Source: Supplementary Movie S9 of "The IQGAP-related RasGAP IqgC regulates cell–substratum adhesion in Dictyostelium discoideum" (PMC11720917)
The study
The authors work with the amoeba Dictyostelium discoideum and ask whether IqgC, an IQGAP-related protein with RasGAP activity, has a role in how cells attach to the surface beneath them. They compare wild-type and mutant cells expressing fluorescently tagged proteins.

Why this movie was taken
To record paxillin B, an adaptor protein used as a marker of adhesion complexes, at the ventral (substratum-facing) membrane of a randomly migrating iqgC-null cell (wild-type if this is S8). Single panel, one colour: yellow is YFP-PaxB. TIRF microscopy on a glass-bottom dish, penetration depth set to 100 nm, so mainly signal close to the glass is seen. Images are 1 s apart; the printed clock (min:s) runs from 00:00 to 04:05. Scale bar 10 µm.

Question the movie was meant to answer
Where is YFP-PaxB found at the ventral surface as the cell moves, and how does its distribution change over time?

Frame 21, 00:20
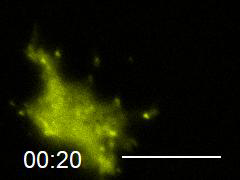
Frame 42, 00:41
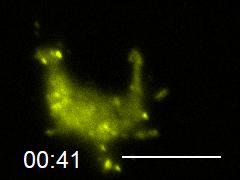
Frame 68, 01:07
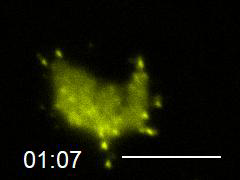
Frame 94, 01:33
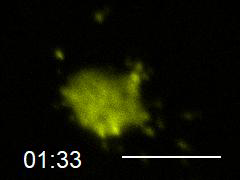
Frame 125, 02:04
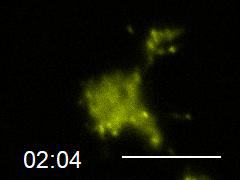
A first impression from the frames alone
The longest-lived PaxB sites all began as outlying contacts ahead of the continuous footprint. Seen: the corner anchor lights up outside the footprint by 00:07 and is enclosed near 00:34. The punctum beside the first long pseudopod is isolated at 00:07, before the pseudopod fills in, and holds its place until about 01:45. The kept pseudopod's base punctum appears as a lone spot around 01:43 and lasts to the end. The bright punctum of the opposite pseudopod starts at one end of the detached strip near 02:24 and lasts about 90 s. Puncta first seen inside the body are harder to follow and seem to shuffle within seconds to tens of seconds. Inference: lifetime may be set at birth, with contacts founded by a probing filopodium or pseudopod tip maturing into anchors while contacts formed under the body turn over fast. Caveat: isolated spots are easier to track than spots on a bright background, which biases this comparison.

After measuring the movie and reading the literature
Outlying cell contacts: no clear lifetime advantage
In one crawling amoeba, four bright, long-lasting grip points did start ahead of the main contact area, but most such outlying points vanished within 30 seconds, and tracking all of them gave no clear proof that they outlast points born under the cell, though a modest advantage cannot be ruled out.

A crawling Dictyostelium cell grips the glass through small paxillin-rich foci. The first reader saw that four long-held foci began as isolated spots ahead of the continuous footprint, and inferred that lifetime is set by birthplace. The tests that need many cells, a membrane marker or a perturbation cannot be run on these films; the survival comparison can, and it does not support the claim.

Identity first. The cell near 00:45 is printed as wt/YFP-PaxB in Fig. 8b, so this is very probably S8, wild type.

The births are seen: 4 of 4 named sites light up on a dark surround, and 3 of 4 persist clearly as one focus, for 109, at least 144 and at least 104 s. The corner anchor fades from contrast 96 to 15, starting before the defocus near frames 94-100, and returns to 68; it may be two contacts.

They are not the whole long-lived set. A lower-edge focus is on for frames 1-175 with its birth unseen, and one born at the inner body edge lasts 101 s. And of 59 outlying-born foci, 40 lasted under 30 s and 16 under 10 s, one of the first reader's own refuting conditions.

Over all foci in S8 the medians are 20 s outlying and 13 s body-born, p = 0.19. S9, an iqgC-null cell, leans the same way (p = 0.08 at best). Pooling the two cells gives a hazard ratio of 0.75, interval 0.56-1.01, p = 0.056: close, and in the first reader's favour. Within peak-brightness strata it is 1.04, interval 0.75-1.44, though peak brightness partly depends on lifetime and may over-correct. Merging fragments in S8 gives no consistent difference, once with the opposite sign. Stable planted spots of moderate brightness are recovered equally in both places, dim ones are not; artificially short-lived foci do not yield false 90-s tracks.

What is untested is cause: whether filopodia founded the outlying spots, and whether being overrun matters (8 vs 27 foci at one landmark, no effect at another).

The paper reports 116.9 s average PaxB persistence in wild type, about 98 s for mRFP-PaxB (Fig. 1e), so these durations are ordinary. PaxB at filopodial tips is known; vinculin content and, in fibroblasts, lamellipodial pausing are known routes to longer life.

Verdict: the examples are sound; the generalisation is not supported in one wild-type and one mutant cell; a modest effect is not excluded.

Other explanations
1. Birthplace gives a modest survival advantage (the first reader's reading, weakened). For: raw HR 0.75-0.85 pooled over 2 cells, p = 0.056-0.16. Against: nothing significant, HR 1.04-1.15 within brightness strata, 40/59 brief outlying foci. The pooled interval at threshold 12 still allows up to about 44% lower hazard. 'Lifetime set at birth' in the strong form is contradicted by the brief outlying foci. About 18%.
2. Later engagement decides: outlying contacts overrun by the footprint persist. For: landmark 15 s, residual median 30.5 s if overrun (n=8) vs 16 s if not (n=27). Against: landmark 10 s, 14 s (n=5) vs 16 s (n=37); (130,58) and (188,115) reached about 90 s without clear incorporation. About 10%.
3. Pure detection or tracking artefact. For: weak spots fragment on the bright body. Against: planted spots of amplitude 40 or more fully recovered in both places. It feeds the impression of shuffling interior foci but does not make the four sites. About 4%.

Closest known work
PMC9197732 (opened, review), nearest in Dictyostelium: PaxB in long-lived stationary ventral foci; talin A then PaxB recruited to filopodial tips and ventral foci. Same structures; no lifetime by birthplace in the passages read.
PMC4167701 (opened), nearest mechanism: fibroblast filopodia adhesions mature when overrun by a lamellipodium that pauses; those with brief contact (69 ± 47 s) disassemble. Differs in cell type, integrins, time scale; contact history rather than birth decides.
PMC12505270 (opened): PaxB adhesions with VinculinB last longer; typical lifetime about 15-20 s. Split by composition, not birthplace.
PMC10983970 (opened): PaxB punctum lifetime method and LIM mutants; no birthplace split found.
PMC11720917 (opened): source; lifetimes only.
Left as new: only an untested possibility of a modest birthplace effect, nothing established.

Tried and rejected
Tests the claim needs but could not have here: many cells per genotype (one each), a membrane or actin marker to show what founds each outlying contact, and a perturbation. Random-position null is weak and was replaced by block-shifted detections of known maximum lifetime. Distance-to-footprint classes were replaced by local surround brightness because detached islands were classed as outside. The unmerged list in a check includes several re-detections of outlying-born sites among 'body' tracks of 60 s or more (for example the strip spot), which favours the first reader; systematic merging did not uphold an excess, but merged body tracks of 60 s or more may be partly chained, so this is unresolved. S1 and S2 unusable. No repeated frames; isolated spots stay within about 0-2 px. Bleaching not modelled. Multiple thresholds were tried and all are reported; no correction for multiple testing.

